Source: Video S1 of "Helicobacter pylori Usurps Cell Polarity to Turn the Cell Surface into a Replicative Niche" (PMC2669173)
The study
The authors use live-cell microscopy and cultured epithelia to follow the fate of H. pylori attached to host cells, and test what the injected bacterial protein CagA does in this interaction.

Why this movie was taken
Fixed images cannot show what becomes of an individual attached bacterium. A confluent monolayer of MDCK (dog kidney epithelial) cells on glass was exposed briefly to H. pylori and washed to remove unattached bacteria; imaging medium contained nutrients for cells and bacteria. The strain is not named in the caption, probably wild-type G27-MA. Single panel, transmitted light (DIC), grey scale, no fluorescent marker. Two bacteria over the intercellular junctions are followed; numbered coloured arrows added by the authors mark tracked bacteria. The caption says one image per minute over 6.75 h, but 271 frames over that time would be about 1.5 min per frame. No clock or scale bar is visible in the frames supplied.

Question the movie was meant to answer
What happens over several hours to individual bacteria attached to the host cell surface, and where are they relative to their starting site?

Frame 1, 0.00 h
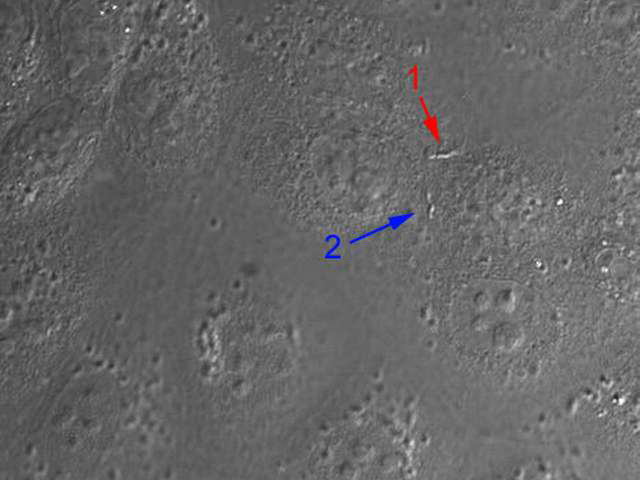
The system is a living epithelial sheet with a few bacteria anchored to its outer face. MDCK cells form a flat, polarized layer in which tight and adherens junctions seal neighbours together and separate the apical surface, facing the medium, from the basolateral side. *H. pylori* is a helical, flagellated rod that holds on through outer-membrane adhesins. In other work, its type IV secretion system injects CagA, which disturbs host polarity kinases and junction proteins, often near the junctions themselves.

The wash has removed unattached bacteria, so the movie can ask whether an attached cell dies, detaches, is internalized, wanders, or grows and divides in place on what the host supplies.

At the start the host sheet looks healthy: cells are spread and continuous, with nuclei and nucleoli visible, granular cytoplasm around them and smoother, thin regions farther out, and no rounding or gaps. The two tracked bacteria lie close together where neighbouring cells meet. Bacterium 1 lies flat as a long, slightly kinked rod; bacterium 2 appears as two short segments end to end, either a helical body partly out of focus or a cell near division. One frame cannot show firm attachment, viability or CagA delivery, only starting positions.

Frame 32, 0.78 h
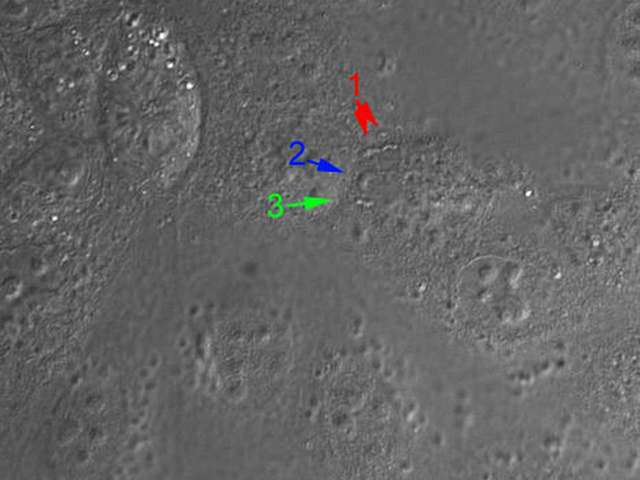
Bacterium 2 is alive and multiplying where it is attached. Its two segments become distinct from about 0.25 h, shift and tilt against each other, and by 0.78 h are tracked separately as 2 (now faint) and 3. This supports the earlier "near division" reading; because *H. pylori* typically takes hours to double in culture, the cell was probably already late in its cycle. Bacterium 1 remains a continuous-looking, kinked rod; the authors mark it as two from 0.53 h, so it is probably septating, with its daughters still end to end.

The bacteria remain near the same junction, and none visibly swims away or disappears into a cell. The junction itself shifts relative to the neighbouring nucleus, especially after 0.65 h, and the bacteria travel with it, as expected if adhesins tether them to the moving host surface. The monolayer shows no gaps. Since the medium contains nutrients, division here cannot yet show that the host, or CagA, is feeding them.

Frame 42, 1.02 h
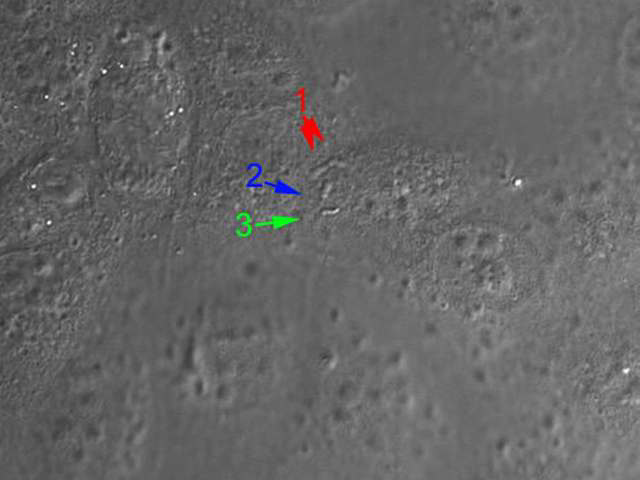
The bacteria stay clustered while the host surface beneath them is pulled sideways. The patch at the cell boundary keeps moving away from the nucleus of the granular cell and toward the neighbour on its other side, whose own nucleus has been shifting the same way; farther off, beyond that neighbour, another host cell has rounded into a smooth-edged dome. Bacteria 1, 2 and 3 travel together, by roughly two lengths of the short rods 2 and 3 relative to a stationary cell nearby, without scattering, so they are more likely being carried by host surface than swimming, though gliding along the junction is not excluded. Actomyosin tension and cell rounding in the sheet could drive this; without an uninfected or CagA-negative comparison, CagA cannot be credited.

Daughters 2 and 3 lie almost pole to pole, looking like one bent line at 0.95 h and two short rods at a steep angle by 1.02 h. That fits siblings held near each other, pivoting on their adhesive contacts. Bacterium 1 bends and turns, but its marked halves have not clearly parted. The fading at 0.97 h affects the host cells too, so it is focus rather than uptake or death. No new division is resolved.

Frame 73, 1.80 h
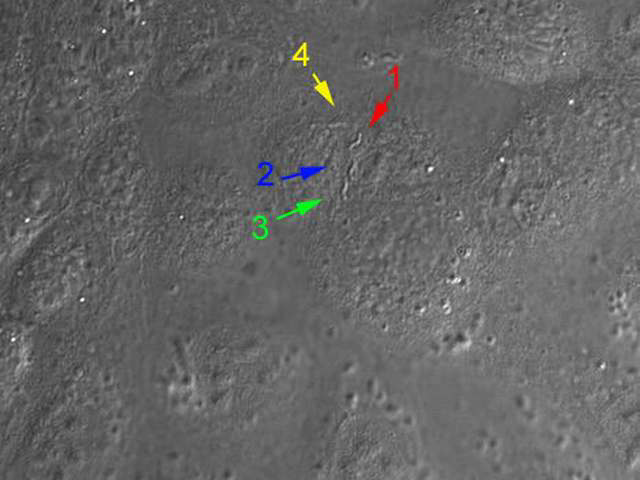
A host cell touching the bacteria very probably divides, while bacterium 1 completes its own division. The neighbour toward which the patch was drawn rounds into a smooth-edged dome by 1.25-1.33 h, elongates at about 1.40 h, and by 1.45-1.50 h is pinched into two domed bodies that flatten by 1.75 h. Rounding, a waist within about ten minutes and respreading as a pair fit mitosis; chromosomes are not resolved. In MDCK cells, mitotic rounding is driven by actomyosin and pressure, and the cell pushes on its neighbours [PMC4696517], which may be what moved the junction. The bacteria stay at its edge, and the sheet shows no gap.

Bacterium 1's halves are still continuous at 1.25 h, are separate rods tracked as 1 and 4 by 1.33 h, and lie at an angle roughly a body length apart by 1.80 h, similar in length. This confirms that 1 was septating, and gives four bacteria at the site. Septum splitting freed the poles, while adhesins probably kept the daughters close. Siblings 2 and 3 pivot again and end nearly in line. One division per founder proves viability but gives no doubling time.

After 1.65 h the nucleoli of the host cell on the other side of the junction fade, and by 1.80 h are no longer recognizable.

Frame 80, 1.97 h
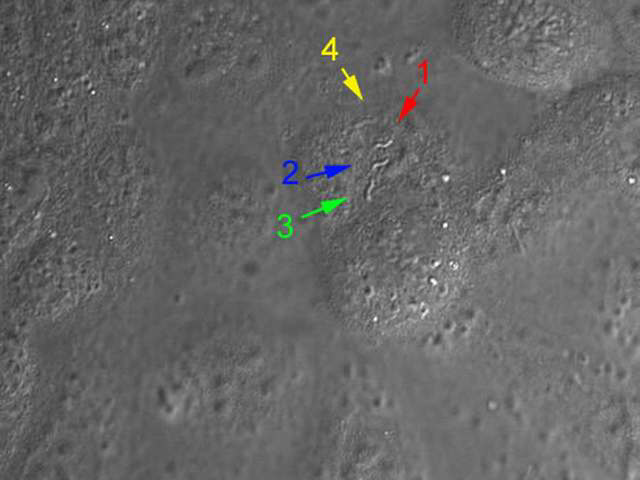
The four bacteria stay together as a microcolony while their host surface moves again, now back toward the second neighbour. The cluster shifts by roughly one body length over about ten minutes, keeping its order and close spacing, which again fits adhesive tethering better than independent swimming. Within it, each rod turns on its own schedule: 1 swings obliquely by 1.85 h, 2 follows by about 1.90 h and ends nearly parallel to 1, while 3 stays steep, close to its sibling's pole. The bacteria therefore probably hold on by limited contacts that allow pivoting, with membrane shear or flagellar activity supplying the torque.

The granular host cell on this side becomes more compact and domed, its vesicles gathering inside a sharper curved margin. It is not the cell that rounded and split earlier but its neighbour across the junction, the one that had shown several nucleoli until about 1.6 h. Losing nucleoli and then rounding suggests that it is entering mitosis, although focus contributes and chromosomes are not resolved. Bacterium 4 stays faint but recognizable, so uptake is not shown. No new bacterial division is resolved.

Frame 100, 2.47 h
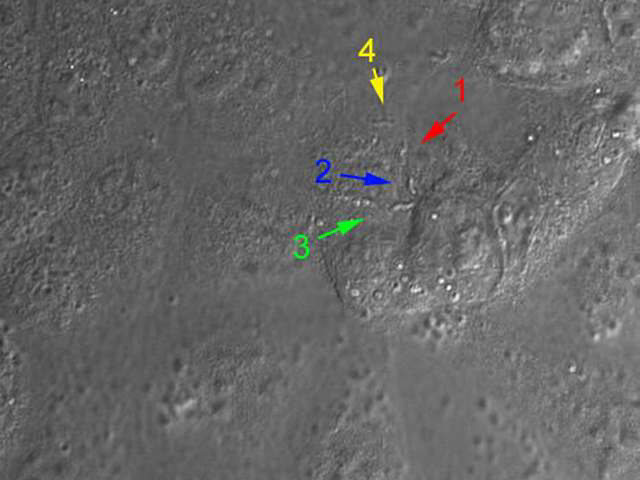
The microcolony is being turned as well as carried, most likely by the host surface it is attached to. Bacteria 1 and 2 swing from oblique to nearly parallel with each other by 2.15 h, tip past that from 2.30 h, and stand steeply by 2.47 h. Bacterium 3 turns more slowly, but in the same direction. This shared rotation modifies my earlier emphasis on independent pivoting: shear in the membrane and cortex probably drives much of it, with each rod's contacts setting its pace. The four stay clustered, and 4 is only faintly resolved.

The neighbouring granular host cell completes its rounding by about 2.30 h, with 3 lying along its margin and the whole colony drawn several body lengths back toward it since about 1.5 h. A short irregular band appears near its middle at about 2.2 h, possibly aligned chromosomes. By 2.47 h a dark cleft cuts in from the side where 2 and 3 sit. After the loss of nucleoli and the rounding, a division furrow is the likeliest reading; a fold or a boundary between overlapping cells is less so, and without a DNA marker mitosis is not proven. No bacterial division or uptake is evident.

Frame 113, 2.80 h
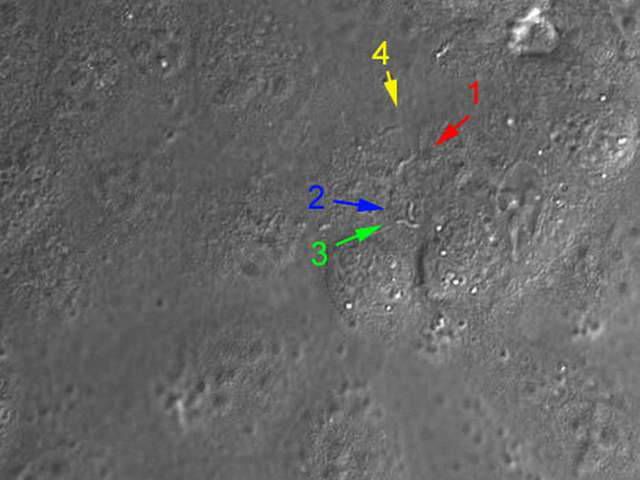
The rounded host cell beside the microcolony very probably completes cytokinesis. The cleft deepens through 2.58 h, and by 2.65 h two rounded, vesicle-filled bodies face each other across it. By 2.75 to 2.80 h both flatten, with the cleft persisting as a narrow boundary. Furrowing over about ten minutes and then respreading fits actomyosin cytokinesis, and the earlier loss of nucleoli and the rounding fit it too; chromosomes are still unresolved.

The bacteria ride this surface without being shed. Siblings 2 and 3 stay pole to pole in an L near the end of the cleft and shift toward it, while 1 turns oblique, nearly parallel to 4. The gap between 1 and 2 widens, but 1 and 4 stay similarly spaced, suggesting local membrane stretch. Bacterium 4 is clearer now, arguing against uptake or lysis; no bacterium divides.

Farther away, a compact refractile body appears where a domed cell stood, possibly a dying or extruding cell.

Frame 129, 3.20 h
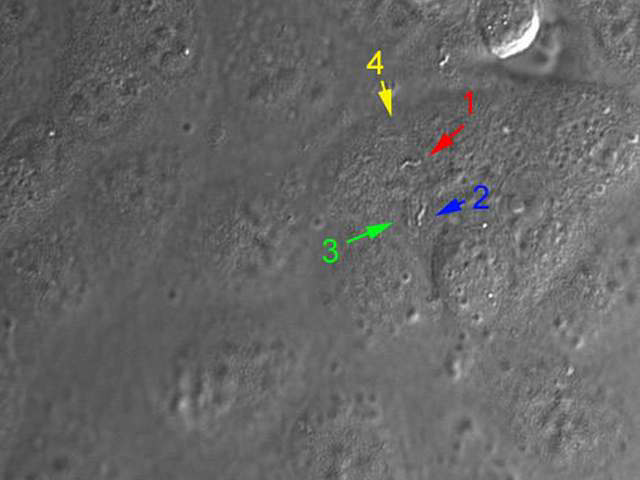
Siblings 2 and 3 fold together like a hinge. Their right-angled L closes to a narrow V by 3.07 h, with the lower poles still close, and by 3.12 to 3.20 h they lie side by side. Bacterium 3 does most of the turning while 2 stays steep, so contacts near the facing poles probably act as the pivot. Bacterium 1 turns the same way, from steep to nearly flat, and 4 turns only slightly. This again suggests a shared surface shear resisted differently by each rod's adhesion. Bacterium 4 sharpens, then fades with focus; no rod divides or visibly enters a cell.

The two presumed daughter cells beside them respread unequally: one is already flat by about 2.9 h, while the other stays domed behind a sharp margin at the cleft, which remains as their shared boundary.

Farther off, a large smooth-edged, granular sphere comes into view where the irregular refractile body lay. My dying-cell reading is therefore less secure: mitotic rounding or a loosely attached cell shifting into view is also possible.

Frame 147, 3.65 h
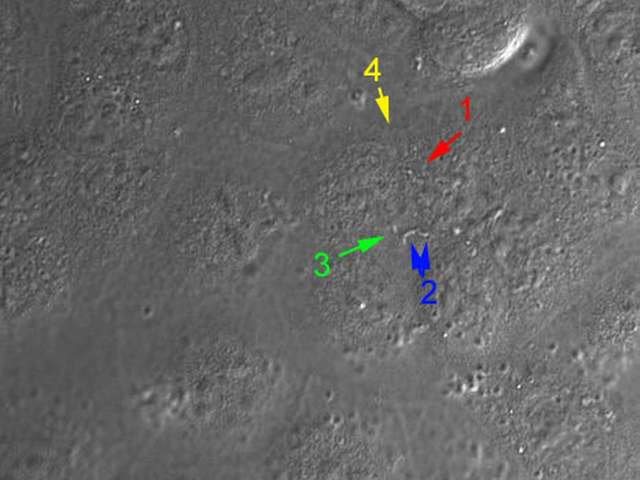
Bacterium 2 has probably reached its second division, strengthening the case that attached bacteria can grow as well as survive. It lengthens from a short, steep rod into a longer sinuous one by 3.58 h, then lies as a bent arch that the authors mark with two arrows at 3.65 h. The bend fits a septating cell flexing at midbody, but separate daughters are not resolved. Since 2 became distinct from 3 at roughly 0.25-0.78 h, its generation time is about 3 h. Nutrients could still come from the medium rather than the host.

Siblings 2 and 3 reopen into a V by 3.50 h, so their folding was reversible pivoting. Bacteria 1 and 4 become indistinct at 3.65 h as the focal plane changes, so loss or uptake cannot be inferred. An untracked pair of rods, one longer and one shorter, meeting at a sharp angle, comes into view on the neighbouring host surface from 3.43 h and changes orientation; it may be another dividing or paired bacterium.

The domed daughter host cell beside the colony flattens and its cleft fades, while the distant sphere broadens, favouring respreading over death.

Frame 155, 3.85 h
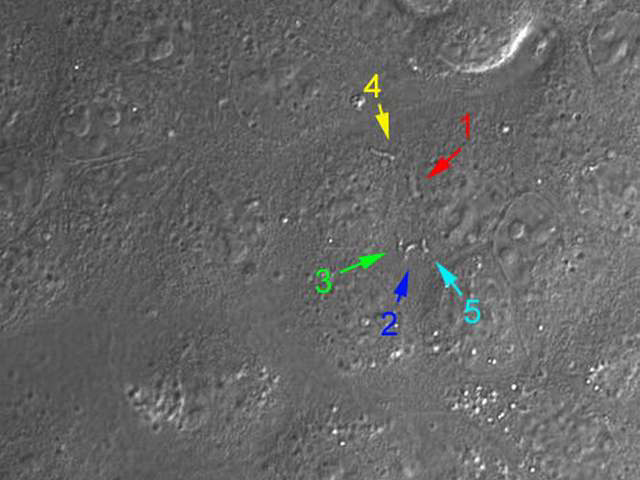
Bacterium 2 has now completed the division suspected at 3.65 h, giving five tracked bacteria. Its arched body breaks near the bend, and by 3.75 h two short rods, 2 and 5, stand apart with a clear gap. The earlier bending therefore probably was flexing at a septum. From its own birth at 0.25-0.78 h, the cell cycle took about 3-3.5 h, so this bacterium grew and divided while attached. Sibling 3 has not visibly divided; it and 2 keep pivoting beside each other, so the siblings are not tightly synchronized.

Bacterium 4 returns as a long, slightly beaded rod, perhaps nearing division, and 1 is faintly visible by 3.85 h; their fading was focus, not uptake or lysis.

Host nuclei and nucleoli sharpen as focus moves, and the sheet remains continuous. One daughter of the host cell that split beside the colony now shows a rounded nucleus, as expected after mitosis. The untracked rods on the neighbouring host surface blur and are lost as the focal plane moves into the cells; they lay apart from the nuclear margins now in view, so they were probably surface bacteria.

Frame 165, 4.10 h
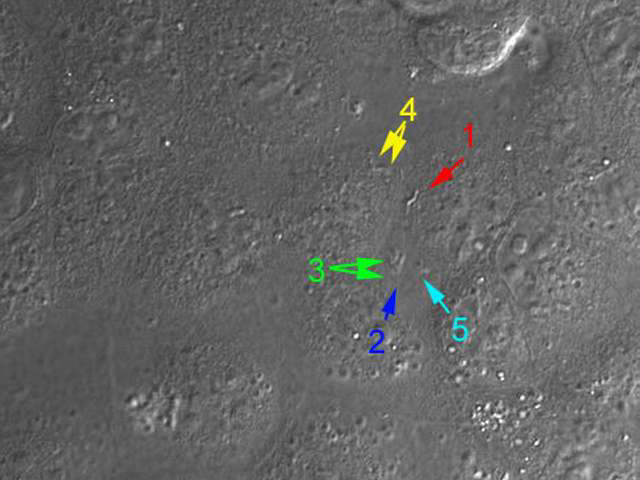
The remaining older daughters appear to be reaching their own divisions, so growth at the junction is not limited to bacterium 2. The authors mark bacterium 3 as two from 4.05 h, when it is a long, steep rod beside 2, and bacterium 4 as two by 4.10 h, after appearing long and slightly bent. Both are probably septating, but neither pair of daughters is resolved. Bacterium 3 is about 3.3-3.8 h old and 4 only about 2.3-2.8 h, so attached cells evidently differ in cycle timing.

Newborn 5 swings from steep to oblique by 3.90 h and stays close to its sibling, while 2 and 3 turn nearly parallel by 4.03 h; the septal split again frees poles to pivot without shedding the cells.

Bacterium 1 sharpens into a kinked rod as the nuclei blur, placing it at a different height from them, consistent with an extracellular, apical position. Bacteria 2, 3 and 5 fade together, which reflects focus on an uneven host surface, not uptake.

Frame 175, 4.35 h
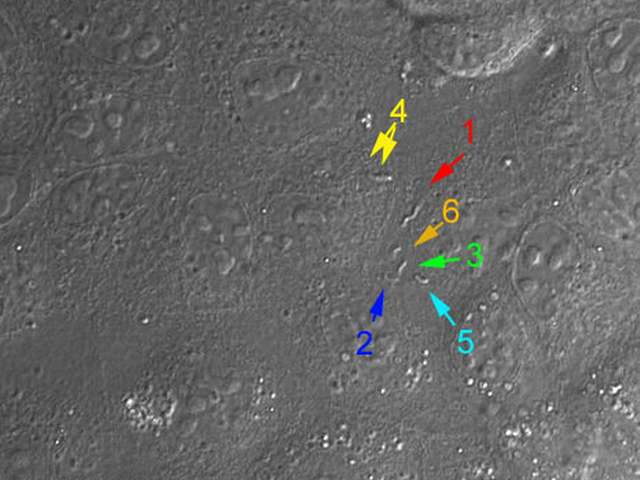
Bacterium 3 has now divided, so the microcolony has six tracked members. Two of its parts already look separate at 4.12 to 4.17 h, before focus blurs the group from 4.22 to 4.30 h, and the authors track 3 and 6 apart by 4.35 h, with a clear gap. Its cycle therefore took roughly 3.4-4.1 h from birth, up to about half an hour longer than that of its sibling 2, a modest lag that may reflect unequal size or nutrient access. During the split, the bacterium lies against 2 and the authors' labels appear to change rods: the one called 3 afterwards seems continuous with the former 2. The count is secure, but which of 2 and 3 is 6's sibling is not.

Bacterium 4 is bent near midbody and still marked as two, probably with its septum unfinished. Bacterium 1 looks longer and sinuous, consistent with growth toward division. Bacteria 1, 6, 3 and 2 form a loose line beside the presumed junction, with 5 just off it, so the progeny are staying local.

Host nuclei and several bacteria are now sharp together, which weakens my earlier focus-based argument that bacterium 1 lies apically. The sheet remains continuous.

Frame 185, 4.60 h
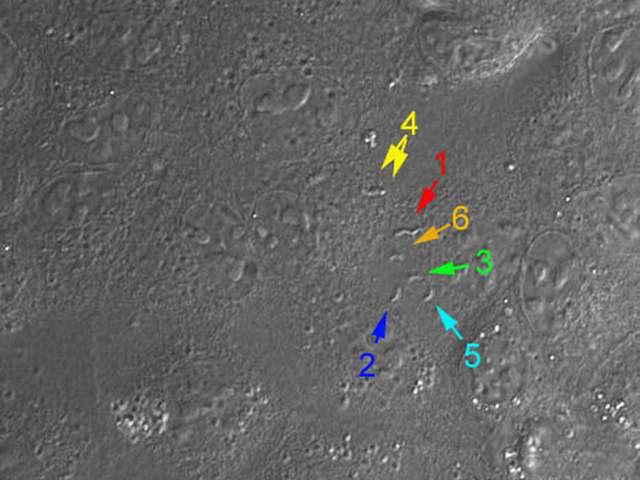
The microcolony is between divisions: its six tracked bacteria stay attached, and the two founder-1 descendants are still growing or finishing septation. Bacterium 4 remains a long rod, flexing slightly near midbody, with no gap between its marked halves. About half an hour after the authors first marked it as two, its daughters are still end to end, so separation is evidently slow. Bacterium 1 is long and sinuous, consistent with growth toward its own division.

The short newborns pivot back and forth. Bacteria 2 and 3 line up end to end, bend apart by 4.47 h, realign by 4.55 h and part again, while 5 swings from flat to steep within about three minutes. Steady host shear would not readily reverse like this, so flagellar torque or local membrane fluctuations acting on few contacts are probable; my earlier emphasis on shared shear does not fit here. Bacterium 4 turns little, perhaps because its longer body has more contacts.

The colony and host nuclei shift together, so this is mostly field drift, not dispersal.

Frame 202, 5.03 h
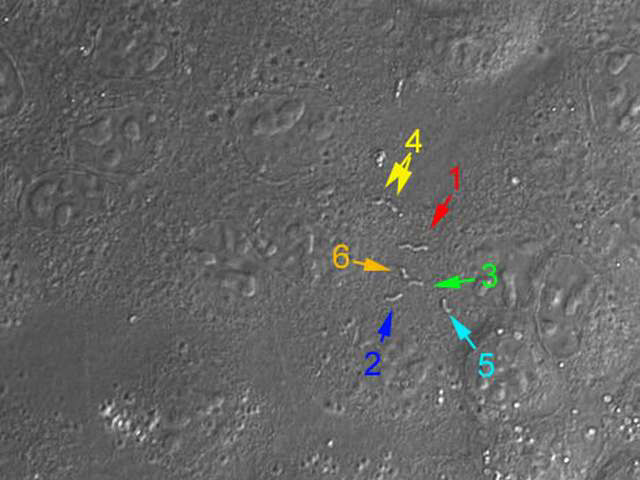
Founder 1's two descendants are nearing the end of their cycles while the younger four rearrange without dispersing. Bacterium 4 lengthens into a thin, beaded rod and by 5.03 h is sharply kinked at midbody, its halves at an angle with perhaps a slight gap. It is now about as long as founder 1 was before it split, so its septum is probably well advanced, nearly an hour after the authors first marked it as two. Bacterium 1 remains sinuous and slightly shorter than 4, with no clear gap.

Among the younger rods, 3 lies nearly pole to pole with 2 from 4.75 to 4.88 h, briefly parts from it and touches it again at about 5.00 h, then meets 6 in a shallow V by 5.03 h. Bacteria 2 and 5 gradually move apart, so the bacteria can creep as well as pivot. Adhesions that break and reform, or local membrane flow, could explain this; directed swimming would probably scatter them faster.

An untracked rod beyond 4 also stays attached. The host sheet remains continuous, and no bacterium visibly enters it.

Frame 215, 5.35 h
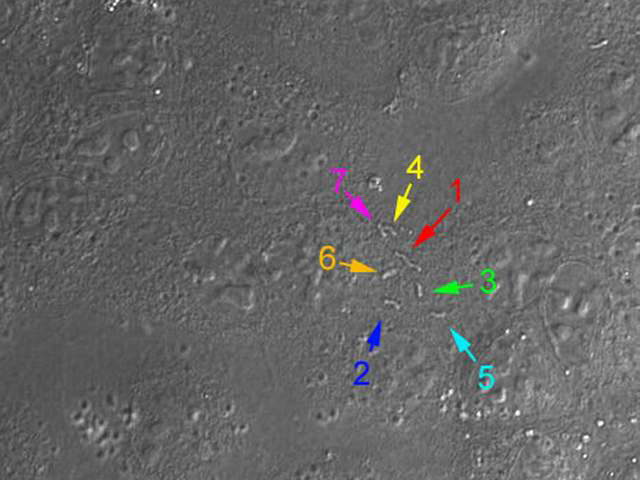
Bacterium 4 is labelled as two cells, 4 and 7, at 5.35 h, bringing the tracked number to seven, but its separation is not yet clear. Its kinked halves look joined at 5.08 h, stay end to end through 5.25 h, and by 5.35 h form a tight V whose arms still touch. At about 4 h from its birth, near 1.33 h, it is at least as slow as bacterium 3, so growth while attached continues in both founder lineages. Sibling 1, the same age, is long and kinked but undivided.

Pair 4/7 moves closer to 1, and the refractile granules beside it shift the same way, which suggests flow of the host surface rather than swimming. Bacterium 6 separates from 3 and ends near 1, while 2 and 5 pivot through large angles; these local moves probably reflect changing adhesive contacts or flagellar torque. None disperses or visibly enters a cell. Nutrient source and any role for CagA remain untested here.

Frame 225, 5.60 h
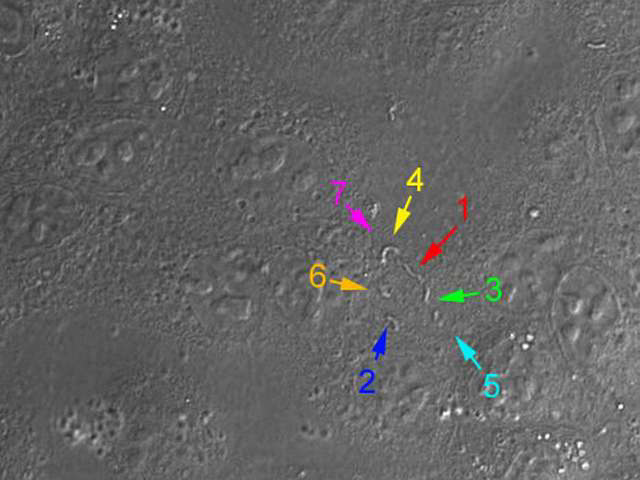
The microcolony remains attached and pivots in place, with no clear new division. Siblings 4 and 7 swing from a tight V into a squared arch by 5.53 h and a smooth hook at 5.60 h. That outline still looks continuous, so they may share a septal link, or simply touch pole to pole.

Bacterium 1 stays long and kinked, now about 4.3 h old and still without a visible gap. Its line with 3 at 5.53 h is neighbours meeting end to end, not extra growth. Bacterium 2 turns from nearly flat to steep and then shows as a small arch, 5 turns steep, and 6 steepens and then looks short at 5.60 h, perhaps tipped up or out of focus.

Pair 4/7 keeps moving toward 1 together with the nearby refractile granules, more than the distant host nuclei shift, again favouring local flow of the host surface. As focus reaches the nuclei, they look intact, and the sheet stays continuous.

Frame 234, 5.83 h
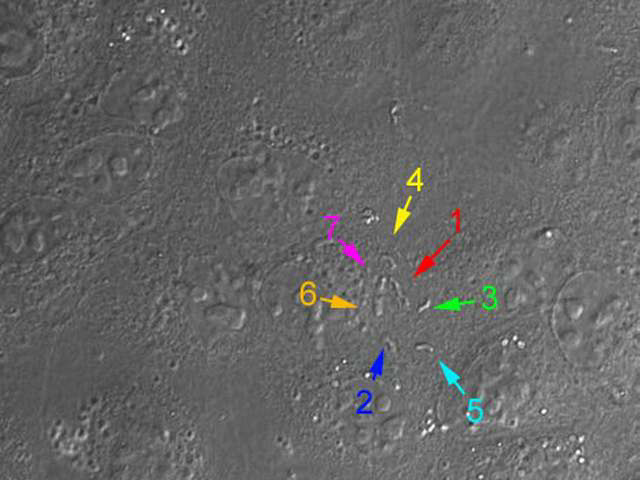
Siblings 4 and 7 have now separated, which settles the doubt raised at 5.60 h: their smooth hook opens from about 5.65 h, and by about 5.70 h a steep rod, 7, lies free beneath a flatter, arched one, 4. Whether the last link was septal or only pole-to-pole contact cannot be told. If it was septal, 4's cycle took about 4.4 h. Bacterium 7 now lies beside the upper end of 1, close enough that the two form a narrow inverted V. Bacterium 1 remains long and sinuous, without a resolved gap, about 4.5 h after its birth, so it lags its sibling.

Bacterium 5 turns progressively from steep to nearly flat over about ten minutes, and 3 tilts the same way. This gradual, shared turning fits local surface shear better than the rapid reversals around 4.5 h did, so both forces may act. Bacteria 2 and 5 shift somewhat farther than the host nuclei, suggesting slow creeping or local membrane flow.

Bacterium 6 is hard to follow as focus reaches the nuclei, so its faintness is not evidence of uptake or loss.

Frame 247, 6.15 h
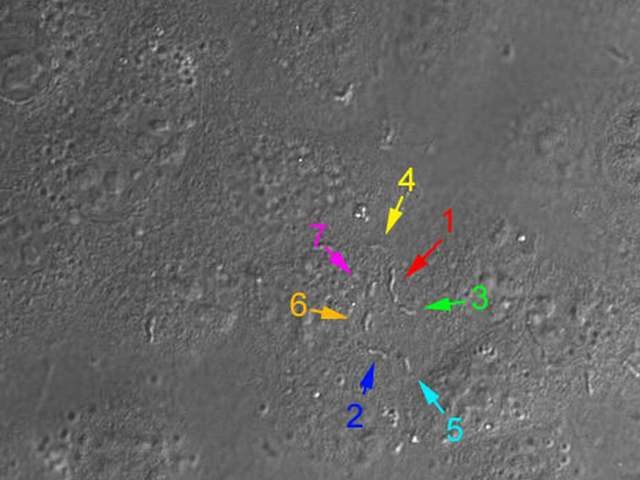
The seven-member microcolony stays at its site, and bacterium 6 reappears as a short, steep rod below 7, so its earlier faintness was focus, not loss or uptake. As several rods sharpen from 5.92 h, host nuclei blur. This puts those rods at a different height from the nuclei, consistent with an extracellular apical position but not proof of it.

Bacterium 1 steepens from oblique and stays sinuous with no resolved gap, about 4.8 h after its birth. It now measures about as much as founder 1 did before splitting and nearly twice its own length at 1.6-1.8 h, when it and sibling 4 looked alike in size. It has therefore kept growing, and a late or hidden septum explains its slow cycle better than small size at birth does.

Bacterium 5 turns back from nearly flat to steep, while 3 swings through steep to nearly flat, ending close to the lower pole of 1. Their turning is no longer shared, which weakens the surface-shear explanation at 5.83 h; individual pivoting on limited contacts, perhaps driven by flagella, fits better. A linear boundary, probably a host cell-cell margin, becomes clearer beside 5, supporting the colony's junctional location.

